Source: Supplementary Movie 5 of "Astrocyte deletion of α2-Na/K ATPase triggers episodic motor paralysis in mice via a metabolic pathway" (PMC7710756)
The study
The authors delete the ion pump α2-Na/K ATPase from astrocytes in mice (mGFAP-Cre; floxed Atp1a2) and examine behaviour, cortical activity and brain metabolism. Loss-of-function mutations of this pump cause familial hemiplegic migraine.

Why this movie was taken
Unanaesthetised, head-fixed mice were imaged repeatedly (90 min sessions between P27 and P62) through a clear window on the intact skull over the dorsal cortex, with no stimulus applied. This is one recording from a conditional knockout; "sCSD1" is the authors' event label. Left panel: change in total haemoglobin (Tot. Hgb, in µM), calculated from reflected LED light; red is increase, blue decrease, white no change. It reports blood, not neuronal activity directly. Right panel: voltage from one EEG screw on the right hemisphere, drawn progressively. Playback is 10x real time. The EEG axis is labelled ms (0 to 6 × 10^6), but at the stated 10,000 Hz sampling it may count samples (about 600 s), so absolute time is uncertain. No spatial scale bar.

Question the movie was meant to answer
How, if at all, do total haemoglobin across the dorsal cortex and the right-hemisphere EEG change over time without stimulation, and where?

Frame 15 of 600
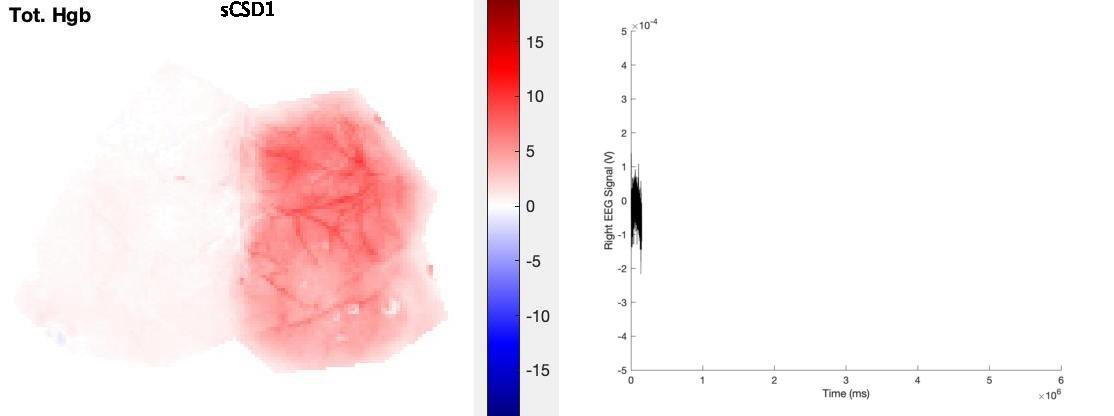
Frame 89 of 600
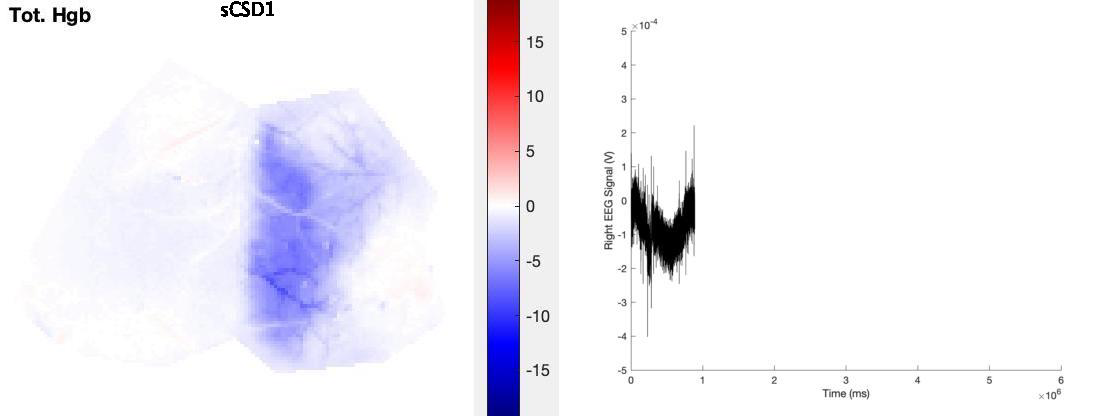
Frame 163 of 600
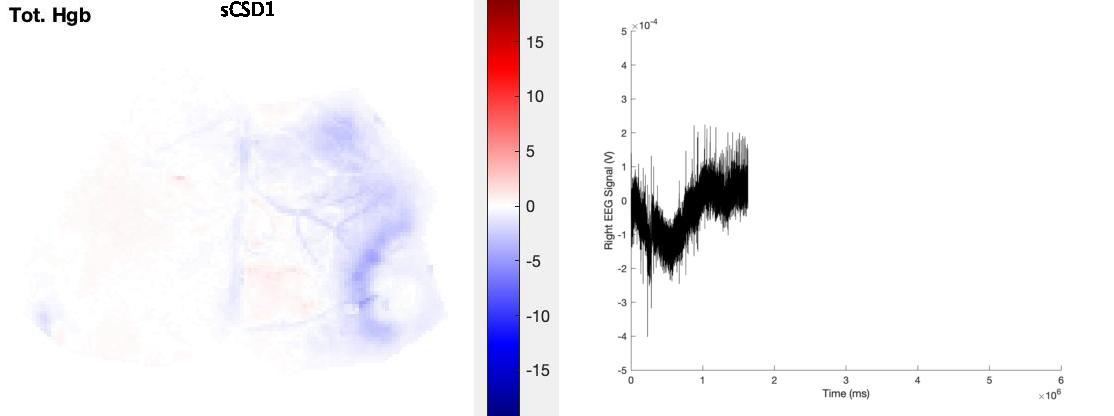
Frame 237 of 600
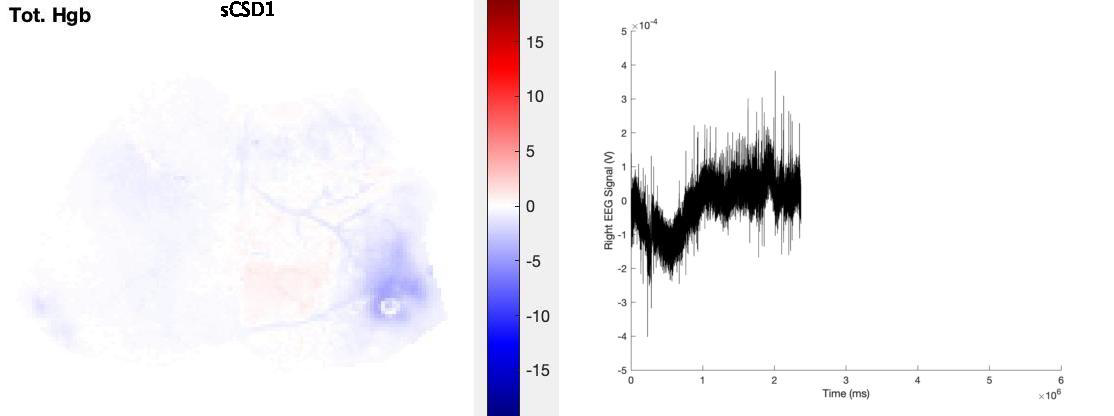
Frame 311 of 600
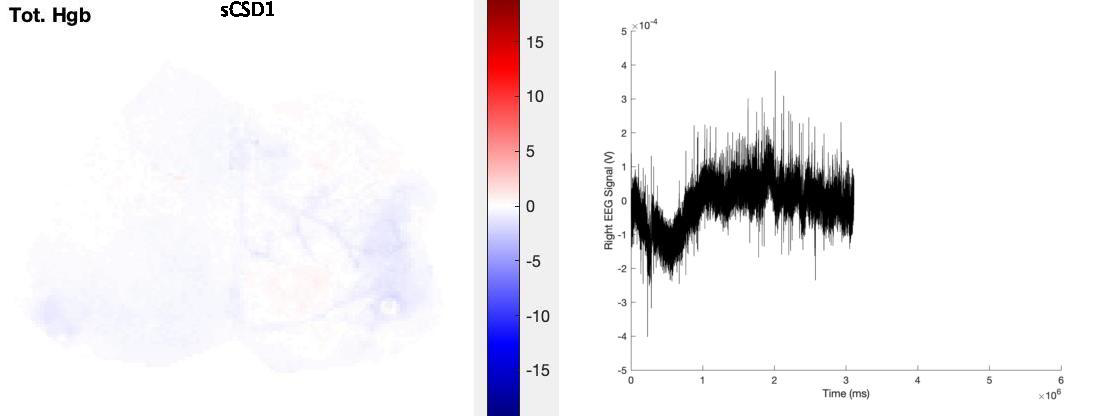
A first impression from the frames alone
Blood loss follows a curved route that may run opposite to the wave that filled the vessels. Seen: the last excess arrives beside the midline and at the frontal edge (frames 1-15). The deficit then starts posteromedially (48), extends anteriorly (81-89), moves anterolaterally (115-131) and ends posterolaterally (198-265). Known: oligaemia usually follows spreading depolarisation with a roughly similar delay, so it should repeat the front's order. Inference: if depolarisation entered posterolaterally, as in one companion recording, this is close to last in, first out. The dilation-to-constriction interval would then vary by several-fold with region instead of being fixed. A turning, separately propagating constrictor process is also possible.

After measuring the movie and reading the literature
Blood loss deepens midline-first; wave reversal unproven
After a spontaneous wave of depolarisation in the mouse cortex, the following loss of blood was deepest first beside the midline and last at the outer edge in 2 of 6 recorded events (a third in part), but whether this truly runs against the wave was not shown in full in any single event.

The deciding test, calcium arrival and every trough in one full-length event, could not be run: sCSD5 is cut at its end, sCSD6 at its start, and sCSD7's movie was not opened. No control events were measured. Reversal of the trough against calcium was therefore shown whole in 0 of 4 calcium movies.

When a spreading depolarisation crosses cortex, blood first rises and then falls. The first reader saw the fall move outward from the midline and guessed that it might run against the wave.

The order is real in sCSD1. Trough time rises with distance from the midline (rho 0.91, n=2427 pixels) and hardly along the antero-posterior axis: 79-89 s medially, 137 s mid-laterally, 236 s in the posterolateral pocket. A later window and the other hemisphere lack it. Zero-crossings depend on baseline, and the pocket may be a separate late dip. Across 6 events the midline-first trough is clear in 2 (sCSD1, sCSD6; two mice), partial in sCSD5, equivocal in sCSD2 and weak in sCSD3 and sCSD4.

sCSD1's front was not captured, as the authors' Supplementary Fig. 8b states. In sCSD5 calcium enters posterolaterally and reaches medial cortex 32-38 s later. Peak, zero-crossing and even half-fall still follow calcium overall (rho 0.81, 0.79, 0.51), which counts against plain reversal. Yet the delay to half-fall is 100 s posterolaterally and 51 s post-medially, and medial cortex reaches its trough while lateral cortex still falls. In sCSD6, against arrival borrowed from sCSD5, trough gives -0.38 overall and -0.78 posteriorly, recovery -0.60 and -0.82; but zero-crossing is 0.09 and half-fall -0.12 overall. The printed sCSD7 plot shows, by eye, calcium sloping one way and the end of the deficit the other.

In sCSD3 and sCSD4, front-to-back events in a third mouse, trough follows calcium (0.78, 0.81) with a weak lateral lag (0.34, 0.32). 

The account I prefer, at about even odds, is inferred: each place adds its own delay, shorter near the midline. A sideways front then looks partly reversed, a front-to-back one does not. Arterial supply or cortical area might set it; neither was mapped. A travelling constrictor, near-fixed delay and processing remain possible.

The source paper plots this but fits only peaks. The nearest other paper opened, PMC9714680, maps blood-volume delay in rats without calcium. What is left as new is the midline-first deficit set against calcium, with Brennan 2007 and Ayata 2004 unread. The claim covers two mice, right hemispheres, P27-30, and says nothing about the pump.

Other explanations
1. Separately propagating constrictor process (15%). For: sCSD1 medial-to-lateral trough steps 78, 85, 88, 95, 106, 119, 121, 176, 201, 212 s. Against: sCSD3 and sCSD4 troughs follow calcium; a regional delay gradient looks the same.
2. Deficit follows the front at near-fixed delay (12%). For: sCSD3, sCSD4, and sCSD5 zero-crossing 0.79. Against: sCSD5 calcium-to-half-fall delay 47-86 s (5-95%), slope 0.30.
3. General last-in, first-out (5%). Against: sCSD3, sCSD4; in sCSD5 the anterior cortex is reached last and half-falls last (583 s).
4. Processing or baseline (13%). Detrending, mean-normalisation and global regression are in Methods. Brain-mean HbT still ranges -2.7 to +5.3 µM, so the display is not fully global-regressed. In sCSD5 the medial pre-event level is raised by 3-4 µM. Baseline moves zero-crossings, hardly the trough times; detrending was not testable.
5. Venous drainage to the sagittal sinus (5%). For: branches turn blue first at frames 48-56. Against: parenchyma follows. Not tested separately.
6. For the sCSD1 posterolateral pocket only: separate local late event (about 40%); a small EEG step near 200 s is by eye, not measured, and the lead is drawn anterior.

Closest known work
PMC7710756 (opened): the source; plots the pattern, does not state deficit order.
Nearest other paper opened: PMC9714680 (passages). Rat ultrafast Doppler during induced SD. Same: blood volume rise then long depression, with a propagation-delay map. Differs: anaesthetised, no calcium, no separate deficit order in the passages read. Left as new: a midline-first deficit compared with calcium arrival, in awake mice.
PMC7393358 (opened, passages): mouse CSD by speckle; fronts spread heterogeneously, and it warns that electrical-haemodynamic coupling may be disturbed. Differs: front direction only.
Not opened, leads only: Brennan 2007 'Distinct vascular conduction with cortical spreading depression' (title in the reference list of PMC9714680) and Ayata 2004 'Pronounced hypoperfusion during spreading depression in mouse cortex'; either could already hold the finding. PMC9903222 and PMC10903093: search openings only. Five searches (29-31, 35, 36) found no match.

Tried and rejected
Zero-crossing as main measure: baseline-fragile (28). First colour inversion: white mapped wrongly, redone (17, 21). sCSD1 front direction: not recoverable. sCSD6 calcium map: only the anterior front is captured (n=540), so sCSD5 arrival was borrowed. sCSD5 troughs: censored laterally at frame 600. General reversal: rejected by sCSD3 and sCSD4 (37). Controls and induced events not measured, so genotype specificity is untested. Millimetre speeds not used.

